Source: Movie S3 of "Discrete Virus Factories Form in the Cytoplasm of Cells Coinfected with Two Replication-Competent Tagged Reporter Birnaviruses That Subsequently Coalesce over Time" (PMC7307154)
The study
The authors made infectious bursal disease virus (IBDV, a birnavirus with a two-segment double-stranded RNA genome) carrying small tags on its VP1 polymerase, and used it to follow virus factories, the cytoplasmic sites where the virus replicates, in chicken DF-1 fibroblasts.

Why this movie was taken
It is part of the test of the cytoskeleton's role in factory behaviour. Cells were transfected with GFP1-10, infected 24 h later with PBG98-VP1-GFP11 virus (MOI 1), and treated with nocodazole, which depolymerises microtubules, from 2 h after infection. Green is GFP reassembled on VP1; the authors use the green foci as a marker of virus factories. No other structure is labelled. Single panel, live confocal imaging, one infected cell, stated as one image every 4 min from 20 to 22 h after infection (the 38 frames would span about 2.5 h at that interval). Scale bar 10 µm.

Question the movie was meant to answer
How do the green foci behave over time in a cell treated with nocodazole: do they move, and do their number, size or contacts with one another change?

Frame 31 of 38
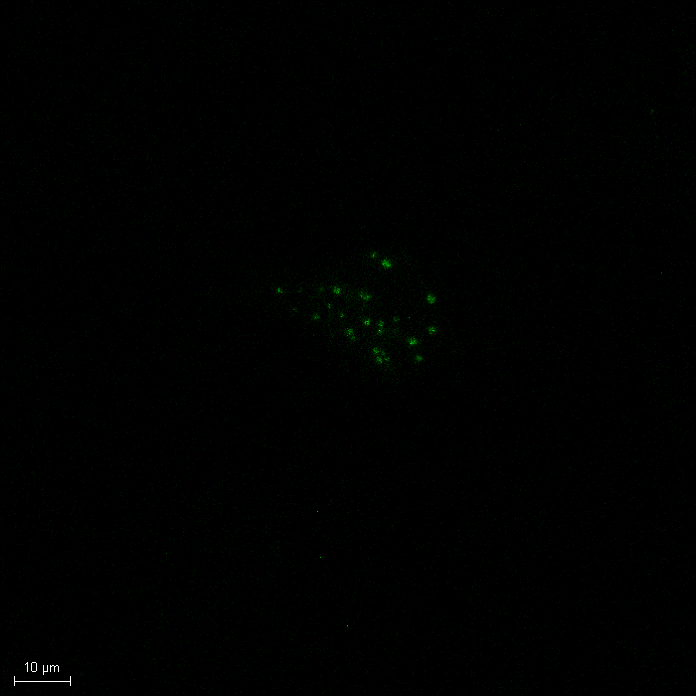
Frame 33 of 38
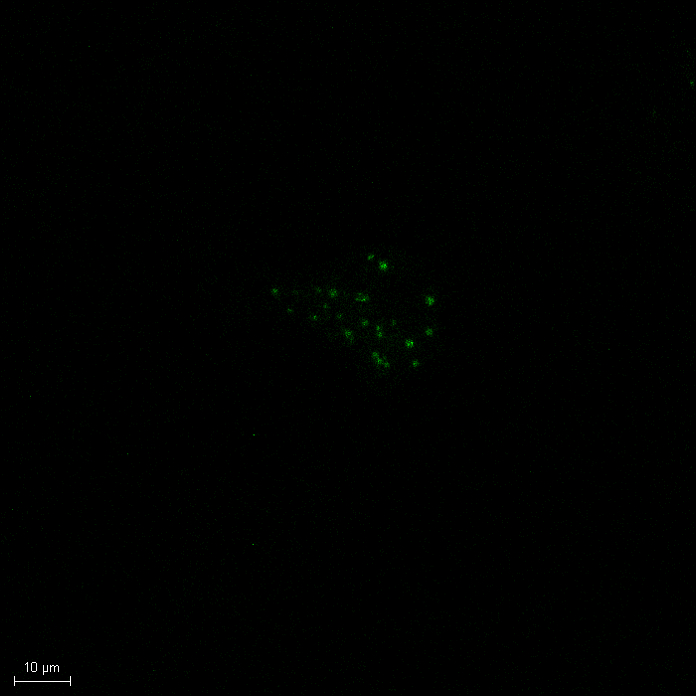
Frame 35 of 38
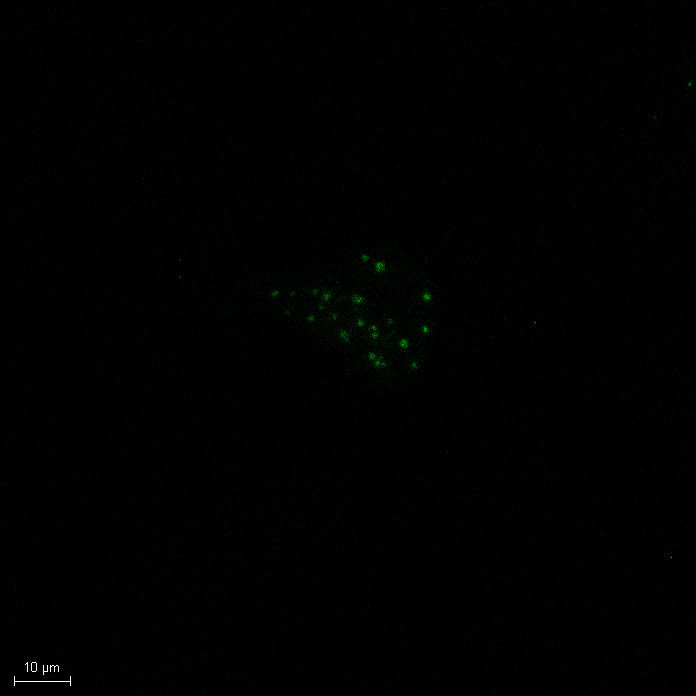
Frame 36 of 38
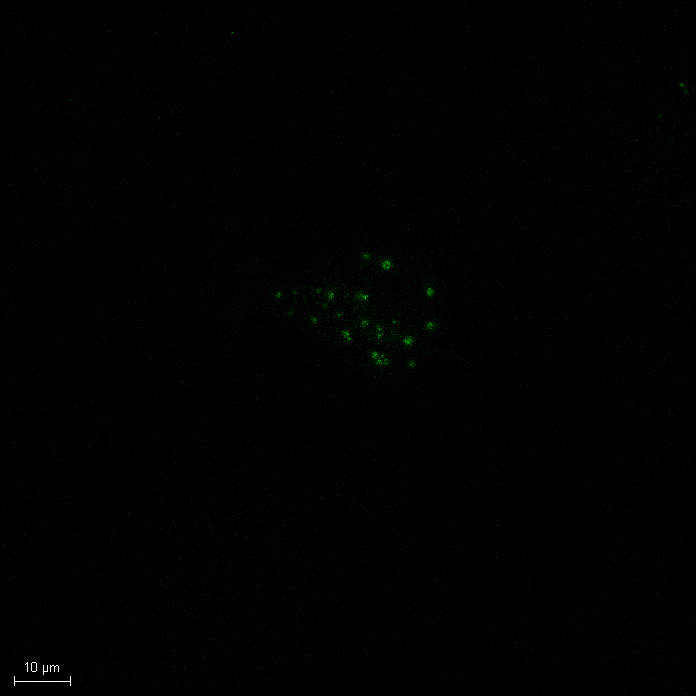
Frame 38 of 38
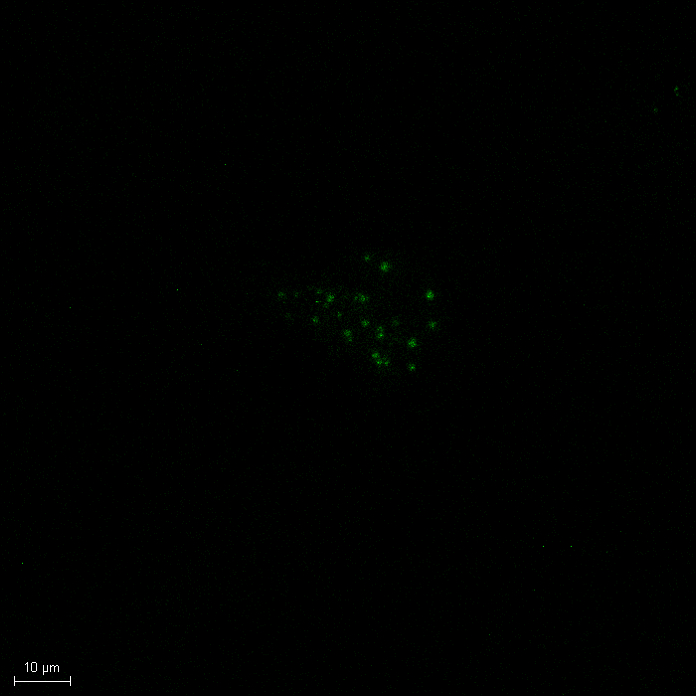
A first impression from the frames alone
Small factories converge late around one larger factory, which itself leaves the cell centre. Frames: at the start the two nearest small foci lie about 3.5 µm from the larger one. By frames 35-38 they lie about 2 µm or less away, and the last frame shows a crowded knot. Over the same time the larger focus moves away from the upper central factory (about 4.5 µm apart at the start, 5 µm at frame 31, near 6 µm at the end) and closer to the tip focus. The neighbours on its two sides therefore move in opposite senses relative to it, which a stage shift or rigid cell rotation cannot produce. The notes stress undirected wandering and do not report this lasting convergence. Inference: local contraction of the extension, or a converging cytoplasmic flow, gathers factories without microtubules, and this knot could be where the next mergers occur. The foci are dim and the distances were read by eye.

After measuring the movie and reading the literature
One virus factory drifts into its neighbours' gap
In the one cell filmed after microtubule removal, a larger virus factory shifts about 1 µm towards three small ones that barely move, which is no more than its own random steps and the choice among 19 factories would give.

The tests that would decide cause, namely an actin label, myosin inhibition, depth and a second nocodazole cell, cannot be run on these files. What follows concerns one group in one cell.

The first reader saw small factories gather around a larger one and suggested contraction or converging flow. The distances are correct: the larger focus comes nearer to three small ones, from 3.5 to 2.4, 3.4 to 2.0 and 5.5 to 3.6 µm, and farther from the upper central one, from 5.05 to 5.8 µm, with a scatter of 0.20-0.25 µm.

What moves late is the larger factory. Between frames 28-31 and 35-38 it shifts 1.14 µm, its three neighbours 0.02, 0.13 and 0.37 µm (a second reference frame agrees). The nearest two small foci keep their 3.0 µm spacing. When I imposed a local contraction on the tracks, the same measurement recovered it and that spacing fell to 2.05 µm, so a contraction of that size would have been noticed. The extension does narrow by about 15%, mostly before frame 28, which explains part of the earlier approach. A scan streak adds a false speck in the last frame.

Is the move special? Its own steps, turned at random, give an equally long run in 62% of trials, so no directed push is shown. In randomised tracks some focus matches the observed approach in 29-50% of runs, and close pairs approach and separate about equally. Three measurements go the other way: this trio named beforehand would be rare (0.4-2.7%), the focus is the largest mover of 19 in the late window, and interior foci wander much less than edge and tip foci. Chance remains the better account because the trio was chosen after looking.

The other movies give no clear repeat. An automatic count flagged one untreated cell, but inspection did not bear it out.

The paper reports that foci in nocodazole keep moving and meet transiently; Fig. 7A follows the lower cluster of this cell, and Fig. 8C shows partial mixing of two viruses despite nocodazole. Fibroblast vesicles also keep moving without microtubules, depending on myosin II; applying this here is inference.

My reading: one factory wandering, superimposed on a slow change of cell shape. Depth is unresolved, as the methods describe 10-slice stacks. Separately, the paper's 0.62 µm/s does not match this file, where net displacement is about 0.2-0.4 µm per 4-min frame.

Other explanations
(1) Local contraction of the extension as cause of the late crowding: about 6%. For: without L, extension foci fit stretches of 1.04 x 0.85 over the movie, which contributes to L-nC, nB-nC and the early L-nA change. Against: late stretches without L are only 1.01 x 0.95, and the imposed-contraction control looks different. (2) Converging flow: about 3%; neighbours on two sides stay still. (3) Attraction or tethering: about 5%; the approach lasts, but only L moves, and there is no contact; no test possible here. (4) Depth or projection as the main cause: about 6%. Methods say 10-Z stacks unless otherwise stated; the movie is flat, so 3D closeness cannot be tested, though projection alone does not make an in-plane shift of L. nA is some 10-15% dimmer in late frames and UC varies between about 5,300 and 4,000 units, so slight focus change is possible. (5) Stage drift or whole-cell rotation: ruled out for pair distances; rotation is about 5 degrees. (6) Scan streak: explains a speck in frame 38 only.

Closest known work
Nearest: PMC7307154 (source, opened). Same cell, same conclusion that factories keep moving and meet transiently without microtubules; differs in following another cluster and not separating single-focus motion from cell-shape change. PMC10218678 (opened at passages): review; large-scale movement is reduced by nocodazole or cytochalasin D and may be active or passive by collision; no local grouping. PMC8941928 (opened at passages): liquid-like IBDV factories; no nocodazole test returned. PMC3479128 (opened at passages): nocodazole blocks perinuclear condensation of rotavirus viroplasms and keeps their number high; no single-focus motion in the passages read. PMC6125338 (opened at passages): fibroblast vesicles keep diffusivity after colchicine, lose it 10-40 fold with blebbistatin; other cargo, subsecond times. Left as new: only the measurement that one focus moves 1.1 µm among nearly still neighbours.

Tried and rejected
A directed run of L: not supported, 62% of rotated-step trials equal it. Whole-cell convergence: 32 close pairs, mean change -0.08 µm, 6 approach and 5 separate by over 1 µm. Repeat in Movie S2: automatic flag not borne out by eye. My earlier claim that excursions above 1.1 µm are common across the cell is narrowed: they are mostly at edge and tip, and the nearest-neighbour version is inflated at the edge by extrapolated rotation (inference). Brightness as a depth cue: weak and inconclusive. Searches for actin- or flow-driven gathering of factories found no direct match.

